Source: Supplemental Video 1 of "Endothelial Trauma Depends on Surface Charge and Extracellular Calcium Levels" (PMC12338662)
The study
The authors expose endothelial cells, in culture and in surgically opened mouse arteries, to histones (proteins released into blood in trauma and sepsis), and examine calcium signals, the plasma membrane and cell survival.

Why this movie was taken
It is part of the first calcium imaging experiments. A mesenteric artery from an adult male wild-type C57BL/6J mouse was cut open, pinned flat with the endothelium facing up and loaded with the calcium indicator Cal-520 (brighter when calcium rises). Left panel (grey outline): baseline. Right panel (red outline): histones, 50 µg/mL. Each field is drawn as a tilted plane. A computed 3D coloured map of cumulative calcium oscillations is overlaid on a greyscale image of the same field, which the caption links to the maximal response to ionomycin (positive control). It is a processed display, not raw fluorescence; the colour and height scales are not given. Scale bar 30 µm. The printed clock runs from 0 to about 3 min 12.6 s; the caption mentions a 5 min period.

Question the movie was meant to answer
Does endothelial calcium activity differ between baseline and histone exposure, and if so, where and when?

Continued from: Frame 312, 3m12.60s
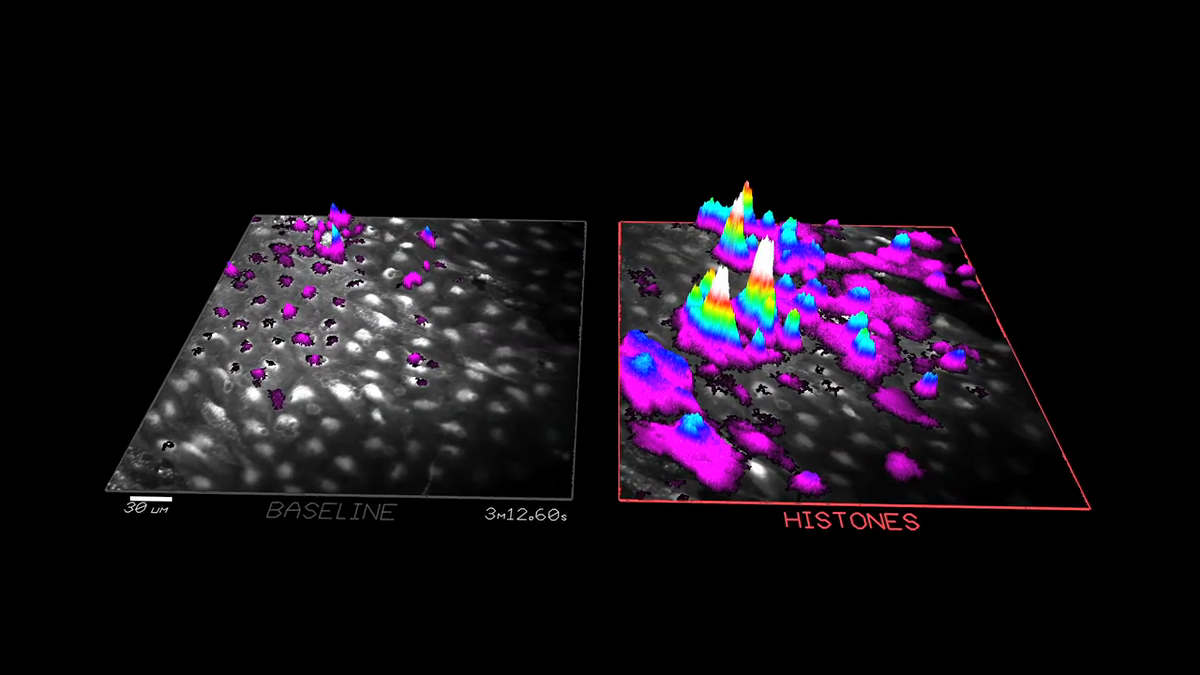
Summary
The endothelium of this opened mesenteric artery is a sheet of coupled cells that use calcium from internal stores and from outside to signal, normally to relax the underlying muscle. At baseline, cells added only small, mostly isolated patches. Under histones, scattered sites registered within 1.8 s, and activity spread through groups of neighbours, covering about a third of the field by 42 s. Thereafter most gains came from small foci in active groups, rising in steps at different times, with another multicellular spread at about 90-97 s and a far-edge area reactivating from about 118 s. Two crescent hot spots kept cycling, one about every 27 s and the other about every 34 s, while far-edge sites rose between them, so activity never stopped across the sheet. A lone cell joined near 167-171 s and a near-edge cell restarted at 184-190 s. The rhythm favours store release and refilling, with some relay between cells, but calcium entry may be needed to sustain it and intermittent membrane leak remains possible. After 192.6 s only the view turned.

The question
Yes, endothelial calcium activity differs between the two panels: by the end, active patches cover about 42% of the field under histones against about 4% at baseline, and reach higher accumulated levels. Activity is patchy, concentrated in multicellular groups with a few tall hot spots, while many cells between them add little. The difference is visible by 13.5 s (12% against well under 1%), strong at 101.7 s and greatest in the final 192.6 s maps; 0 s shows both starting empty. The movie answers where and when clearly within this field, but attribution to histones only partly. It shows one field per condition, no vehicle control and no time of histone addition, and its scales are not given. It cannot identify the calcium source or show cell survival.

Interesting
1. One crescent hot spot began rises near 27, 52, 80, 109, 133 and 163 s; its neighbour near 36, 70, 98, 132 and 170 s. The even spacing suggests that each cell has its own release-and-refill clock. In other arteries, acetylcholine gives the same sequence of a first wave and then unsynchronised oscillations (PMC4836367). I am confident of the timing, less so of the cause. Test with raw traces, store depletion, calcium-free solution and a membrane-impermeant dye.

2. A near-edge site appeared to start a multicellular spread at 90-97 s, then rose again at 184-190 s without the patch widening. Coupling or ATP relay may have weakened, or neighbours become refractory; alternatively, the second release was smaller. Moderately sure of the pattern, unsure of the mechanism. Test with gap-junction blockers, apyrase and local IP3 uncaging in one cell before and after histones.

3. Broad spread and local stepping may have different requirements. In another artery from this study, histones given with Gd3+ produced only small patches over about a tenth of the field, while stepwise rises still occurred there, and some also occurred at baseline. Calcium entry may therefore be what turns local release into multicellular spread. Histones raise calcium and membrane currents in cultured endothelial cells (PMC9776026), but whether through channels or pores is open here. Moderate confidence, since the arteries and perhaps the scales differ. Test with and without Gd3+ in matched arteries, with calcium-free solution, TRPV4 or Piezo1 blockers, and a vehicle-only solution change.

